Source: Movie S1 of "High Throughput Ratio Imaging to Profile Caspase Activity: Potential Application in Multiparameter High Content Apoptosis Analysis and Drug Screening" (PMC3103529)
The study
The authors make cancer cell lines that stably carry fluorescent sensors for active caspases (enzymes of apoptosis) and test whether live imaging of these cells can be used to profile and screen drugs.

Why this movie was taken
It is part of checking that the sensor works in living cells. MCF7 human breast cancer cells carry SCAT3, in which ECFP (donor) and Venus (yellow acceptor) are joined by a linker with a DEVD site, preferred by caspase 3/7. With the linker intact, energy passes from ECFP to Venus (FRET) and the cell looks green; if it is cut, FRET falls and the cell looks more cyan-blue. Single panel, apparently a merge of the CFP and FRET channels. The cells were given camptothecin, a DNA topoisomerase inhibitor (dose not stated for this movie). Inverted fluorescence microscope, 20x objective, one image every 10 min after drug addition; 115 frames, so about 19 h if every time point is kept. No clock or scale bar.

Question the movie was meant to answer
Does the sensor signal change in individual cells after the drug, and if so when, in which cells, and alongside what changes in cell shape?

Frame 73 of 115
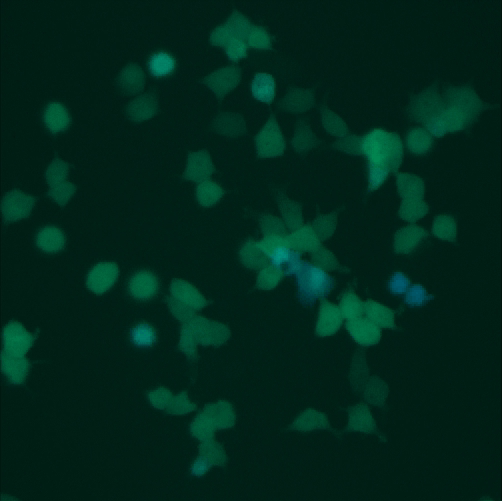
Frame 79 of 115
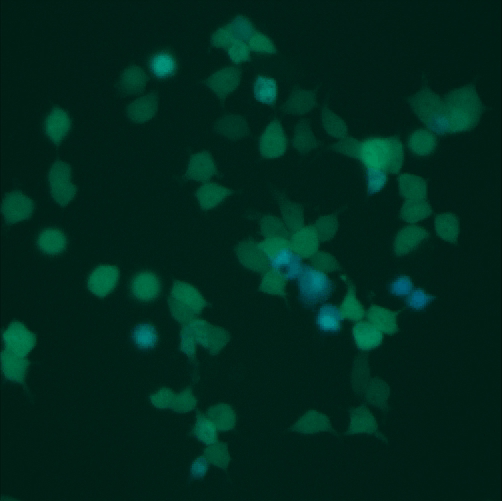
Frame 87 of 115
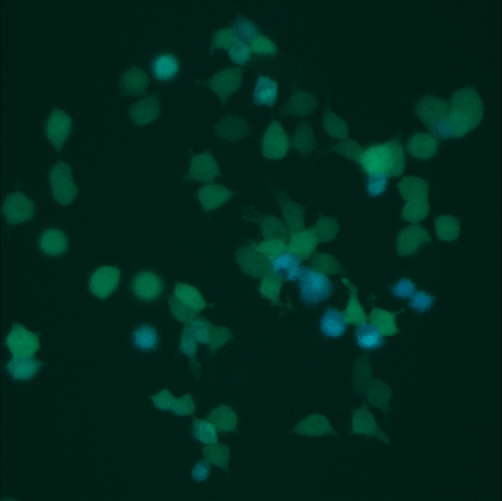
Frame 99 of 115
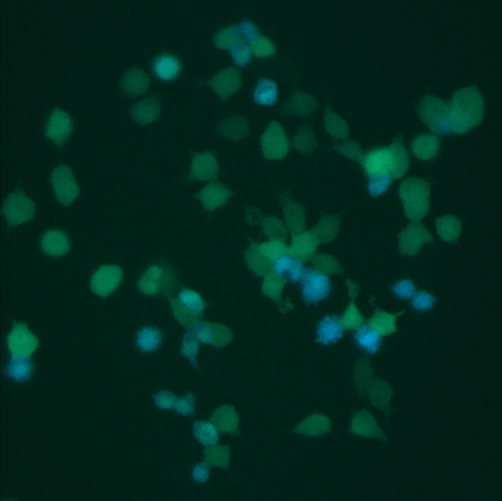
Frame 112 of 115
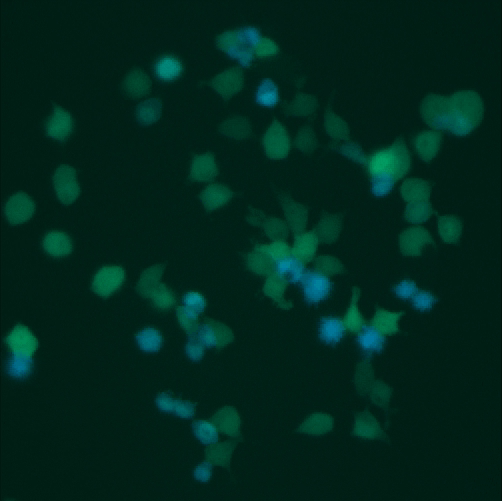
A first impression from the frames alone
Two kinetic classes: fast cleavage with collapse, and slow graded FRET loss in cells that keep their shape. Seen: early casualties such as the attached pair move from high FRET to strongly donor-like within a few frames and become compact. Other cells drift toward ECFP over many frames while still spread, elongated or smooth. Established: MCF7 lack functional caspase-3, which normally amplifies the cascade and makes activation sharp. Inference: with only caspase-7 or a weaker protease acting on DEVD, some cells may cleave substrate slowly below the threshold for contraction. The sensor would then report protease activity not yet tied to death. Selective Venus bleaching or acidification is less likely because many cells of similar brightness stay high-FRET.

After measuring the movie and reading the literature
Dying cancer cells cut caspase sensor at varying speeds
After camptothecin, 24 tracked breast cancer cells cut the caspase sensor at speeds spread over about sevenfold with no clear split into two groups, and one cell clearly cut most of it hours before shrinking.

Untested first: there is no untreated, uncleavable-sensor or caspase-3-restored movie, so the cause of slow cleavage cannot be settled here.

When MCF7 cells die after camptothecin, how sharply does each one switch on its DEVD-cutting protease, and does the switch coincide with collapse? The first reader saw fast cells that collapse and slow cells that keep their shape.

I tracked 24 converting and 17 non-converting cells. Non-converters stay near baseline (SD about 0.01). In an isolated pair, blue rises about 69% as green falls about 27%, as sensor cleavage predicts.

Speed varies in these 24 cells. The attached pair converts in about 50-80 minutes; several others take more than five hours. Maximal rates span 0.032-0.242 of the sensor per frame. One Gaussian is preferred over two (BIC 45.95 vs 48.29) and the largest gap is unremarkable (p = 0.24). A hidden second class is not excluded at this sample size, but none is shown.

Shape is mixed evidence. In favour of the first reader, 8 of 9 faster cells but only 5 of 15 slower cells condense as cleavage begins, and rates differ (p = 0.028, or 0.013 after exclusions). Against it, the difference fades at other density cutoffs (p = 0.63, 0.15, 0.056), four slow cells condense at onset, and early contractors are also brighter, a confounder. Several named shape-keepers contract or bleb later; two others start too late to follow.

Five of 24 cells cross the 25% cutoff 2-4.5 h after cleavage onset, but only one, a spread cell at the top of the field, does so at every cutoff. It was about 90% of the way to its final cleavage when it rounded. That fits poorly with 'slow cleavage below a contraction threshold', though one clustered cell decides little.

In Movie S2 (actinomycin D), nine usable converters also vary in speed. By eye, one fast cell stays large and smooth and one slow cell rounds and blebs.

Lack of caspase-3 may slow the whole population but is common to all cells, so it does not explain why they differ. Variation in active caspase or sensor load is an inference; brighter cells were faster (rho 0.54).

The paper uses this movie only as proof that the sensor works; its gradual and sudden groups are drugs in HeLa populations. About tenfold variation in initiator-caspase activation is known in HeLa (PMC4461398). I rate this a new case of a known kind, of modest interest.

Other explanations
1. Two true kinetic classes (about 15%). For: 8/9 vs 5/15 contraction at onset, cutoff 1.25. Against: BIC and gap tests, four slow early contractors, cutoff dependence. Not excluded at n = 24.

2. Lack of caspase-3 as the reason cells differ (about 10%). Established for MCF7 and plausible for overall slowness, but common to all cells, including the 5-8-frame pair. Untested.

3. Overlap and haze in clusters (contributor to some traces, about 30%; main cause about 5%). For: tr1, top2, LLmid and ctrBig touch or underlie neighbours; c8 has a two-step trace; topRound plateaus at 0.55. top1 is also in a cluster. Against: same rank with a 3-px ROI, and top1 and ctrBig reach full ratio.

4. Late onset and movie end. Rate vs onset rho -0.35, p = 0.10. Explains chain, rchain, ul3, not top1 or the lower-left cells.

5. Sensor expression. Brighter cells are faster (rho 0.54, p = 0.007) and early contractors are brighter (p = 0.015), so the rate-shape link is confounded by brightness, which itself also reports compactness.

6. Selective Venus bleaching or acidification (about 3%). Against: flat neighbours, reciprocal blue and green change. pH not measured.

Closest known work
Nearest opened: PMC4461398 (passages). HeLa, death ligand, initiator-caspase reporter; rate of activation varies about tenfold between cells and slow rises may fall short of death. Left as new here: a roughly sevenfold spread with a DEVD reporter in 24 camptothecin-treated MCF7 cells, and one cell with near-complete cleavage before contraction.

PMC3103529 (source, opened): same movie; population-level gradual/sudden drug groups only.

PMC3503975 (passages): HeLa, Fas; FRET timed against shrinkage; rapid caspase-3 activation; no slow spread class in the passages read.

PMC7556867 (abstract only): caspase-3 FRET with ATP loss in single cells. PMC2376174 (abstract only): MCF-7 lack caspase-3 and showed no bulk DEVDase activity after staurosporine, which differs from the sensor here. PMC5253725 (no matching passages).

Untested lead from memory: Rehm and colleagues' 2002 single-cell FRET work, which I recall included caspase-3-deficient MCF-7; if so it may already cover this. Rehm 2006 (PMC1570423) is not in the open collection.

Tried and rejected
- Watershed areas jump in clusters (ctr2, n15, LLlow); replaced by a FRET-weighted density proxy. That proxy misses pairL (already compact), and non-converters drift: median +15-17% late, corrected, but the 5-95% spread at the end is 0.99-2.2, so some tracks gain density from neighbours or tracking.
- Sigmoid widths mislead for c8, c9round and botLow; maximal rate used as well.
- Tracking failures: leftbot in the first frames; the tail cell's density rise is its bright neighbour.
- Claim of 'about five' early-cleaving, late-contracting cells: reduced to 1 of 24 after checking cutoffs.
- Movie S2: baseline drifts 0.71 to 0.61 to 0.74; weak traces j and k and late values of f, g, h not relied on; ratio not linearised and contraction not measured.
- Searches for snap-action and MCF-7/caspase-3 FRET papers did not return them.

